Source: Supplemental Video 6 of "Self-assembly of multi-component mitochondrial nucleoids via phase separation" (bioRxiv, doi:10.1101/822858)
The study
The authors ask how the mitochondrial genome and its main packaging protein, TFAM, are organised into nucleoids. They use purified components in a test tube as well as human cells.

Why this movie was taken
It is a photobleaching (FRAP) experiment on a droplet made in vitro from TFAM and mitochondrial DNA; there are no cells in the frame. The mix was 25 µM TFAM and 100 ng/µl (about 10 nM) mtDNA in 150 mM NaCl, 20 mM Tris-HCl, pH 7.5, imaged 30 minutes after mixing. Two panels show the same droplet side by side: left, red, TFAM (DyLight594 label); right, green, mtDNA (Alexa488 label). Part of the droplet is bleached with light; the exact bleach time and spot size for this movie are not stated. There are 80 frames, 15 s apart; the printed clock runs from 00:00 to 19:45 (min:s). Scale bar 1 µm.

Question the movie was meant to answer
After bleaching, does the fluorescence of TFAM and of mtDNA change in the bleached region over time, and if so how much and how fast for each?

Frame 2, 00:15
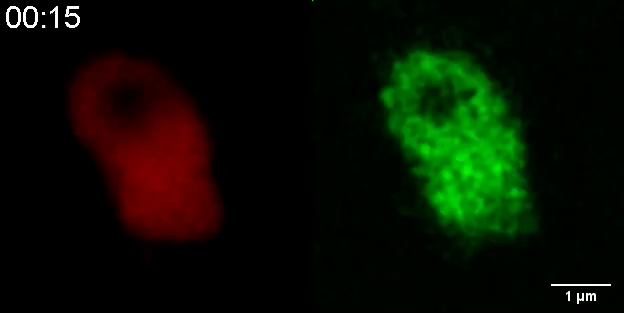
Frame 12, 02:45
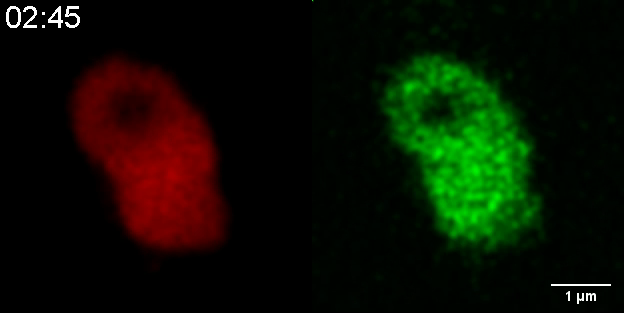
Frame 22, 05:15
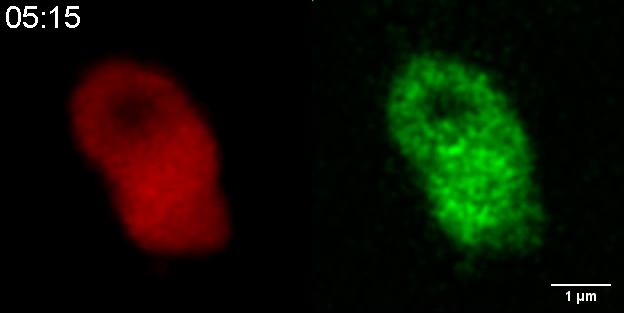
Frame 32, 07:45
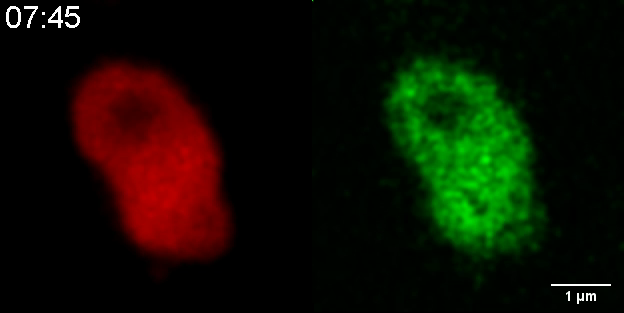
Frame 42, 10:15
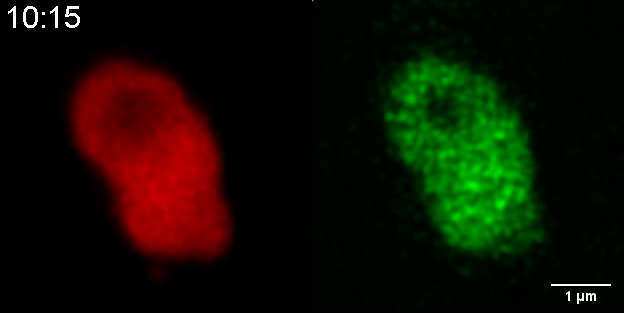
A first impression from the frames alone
TFAM content rises by about 70% while mtDNA does not, so the protein:DNA ratio is not fixed. Frames: TFAM at the unbleached end finishes well above its pre-bleach level (about 70% in the notes), while mtDNA there is flat or slightly dimmer and the body enlarges a little. Knowledge: at about 30 bp per bound TFAM, 10 nM mtDNA offers fewer sites than 25 µM TFAM, so surplus protein is available. Inference: 30-50 min after mixing, the condensate is still taking up TFAM beyond simple DNA coating, perhaps through TFAM-TFAM contacts, without dissolving the DNA scaffold. If real, the composition is not at equilibrium and FRAP is measured on a changing background. Instrument drift in the TFAM channel alone is the main rival.

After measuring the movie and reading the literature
TFAM–DNA droplet keeps gaining protein signal during bleaching test
In one filmed droplet of mitochondrial DNA and its packaging protein, the protein signal rose for 20 minutes by about the same amount everywhere, including the bleached hole, so in this droplet much of the apparent recovery could be newly arrived protein rather than protein mixing inside.

No reference droplet, beads or readable dilute phase exists in these movies, so the source of the extra light is inferred, and each in-vitro condition rests on one droplet.

Within that limit the first reader's observation holds. In the unbleached end TFAM climbs from 120 to 205 grey levels, 1.71 times pre-bleach, while mtDNA falls to 0.76. The TFAM outline widens by about 15%, the mtDNA outline by about 7%. Saturation and repeated frames are negligible.

The form of the rise is informative. Inside this droplet late TFAM equals early TFAM plus a near-constant: slope 0.99-1.06 at five times, 95% interval 0.93-1.06 at the end. Instrument drift would multiply, giving about 1.8; synthetic controls confirm the test separates the two. The unbleached half alone agrees. So the first reader's main rival is unlikely here. Light-activation of dark dye should follow total TFAM, but the increment does not (residual 15.0 against 7.7 levels for a constant). By the end the increment is somewhat larger near the edge, as influx or coating would give, so 'uniform' is approximate.

The TFAM-only droplet of Video S5 also overshoots, to 1.42 times pre-bleach, so DNA is not required. It is weaker support: its outline does not widen, and neither gain with slow diffusion nor dye behaviour is excluded. In both live-cell nucleoid movies opened TFAM falls. Continued uptake, perhaps by TFAM-TFAM contacts, is compatible with all this; the contacts are untested.

A consequence not on the first reader's list follows for this droplet. The difference between unbleached core and bleached spot stays at 90-98 levels from frame 3 to 80. Addition without diffusion fits best, and the paper's diffusivity of 6e-4 µm²/s fits much worse. In live-cell Video S9, where mixing is visible, the equivalent difference falls from 87 to 15.

The paper plots normalised spot curves from 16 droplets and says TFAM diffuses within them. Fig 3H shows the overshoot without comment. Whole-droplet normalisation, suggested but not proved by the Phair citation, would hide the gain: 0.88 raw against 0.54. One droplet cannot overturn sixteen.

Growing droplets are ordinary, and PMC9758202 already separates internal mixing from exchange. New is only this TFAM case. Decisive tests: image an unbleached droplet at two frame rates beside beads, then add second-colour TFAM.

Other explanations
1) TFAM-channel gain or laser drift, 0.05. Predicts slope about 1.8; synthetic gain returned 1.80 and 2.20, added constant 1.00; S6 gives 0.99-1.06 overall and 0.93-1.08 in the unbleached half (mean ratio 1.82). Residual at the end: constant 7.7, gain 32.0 levels. Drift plus diffusion fits S6 worse (best 15.4 vs 7.8). But S5 does not exclude it: gain with slow diffusion gives 8.7 vs 7.3 at 270 s and 12.8 vs 9.9 at 495 s.
2) Photoactivation or dequenching of DyLight594, 0.15. If a dark pool scales with total TFAM, the increment should follow the pre-bleach image. In S6 it does not: residual 15.0 vs 7.7 for a constant, r -0.59; unbleached half 12.4 vs 6.9. In S5 the interior also prefers a constant (16.5 vs 10.5), but with the edge included the two tie (17.4 vs 17.0; earlier 10.4 vs 11.7, favouring the dark pool). So it remains open in S5. It does not explain S6 widening.
3) Focus drift or sinking, 0.05. Object shifts about 12 px and could brighten; red edge sharpness is constant and mtDNA does not rise, though imaging bleaching may hide some of that.
4) Reversible bleaching: at most the small step at frames 2-3; cannot exceed pre-bleach.
5) Fusion of small droplets, 0.03: possible at the bud; smooth rise and no mtDNA gain argue against it as the main source.

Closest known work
Nearest opened: PMC9758202 (passages), half-bleaching shows that classical FRAP cannot separate internal mixing from exchange with the surroundings; same logic, other proteins, no net growth in passages read. Left as new: in one TFAM-mtDNA droplet, an overshooting near-uniform TFAM gain over a persistent bleach pattern.
10.1101/822858 (text passages, figures, supplement opened): same droplet; reports TFAM mobility and immobile mtDNA, not net gain.
PMC8580480 (passages opened): spatial fits separate inside diffusion from boundary influx in liquid droplets; other proteins.
PMC9908939 (passages opened): slow response of poly-rA/PEG condensates to composition change; not protein uptake.
PMC13142342 (passages opened): TFAM-DNA assemblies and stoichiometry; no droplet time course found.
PMC10648231 (passages opened): review of TFAM-mtDNA phase separation; no uptake kinetics.
PMC11424094, PMC13645380 (abstract openings only): condensate exchange theory. Later journal version (EMBO J 2021, cited in PMC10648231) was not available to check.

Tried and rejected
Rejected for S6: simple gain drift; dark-pool photoactivation proportional to TFAM; hole filling by diffusion alone. Rejected in general: DNA needed for the rise (S5), Alexa488 bleed-through (S5; green falls), repeated frames.
Results against my reading: S5 outline does not grow; S5 fits do not separate addition from gain plus slow diffusion, nor (edge included) from a dark pool; S5 deficit drops late; S6 increment is edge-weighted and anticorrelated with pre-bleach TFAM by the end; S6 ring-minus-spot deficit rises slightly, 39 to 48 levels, not perfectly constant; the live-cell movies do not rise. Pre-bleach to late slope in the lower half is 0.79, not 1.
Positive control: in S9 the bleached-unbleached difference falls 87 to 15 in 9 min, though that signal also fades by about a quarter.
Not possible: dilute phase (clipped), Fig 2B neighbour droplet (by eye only), second droplet in S6. A check failed and was rerun as a check.

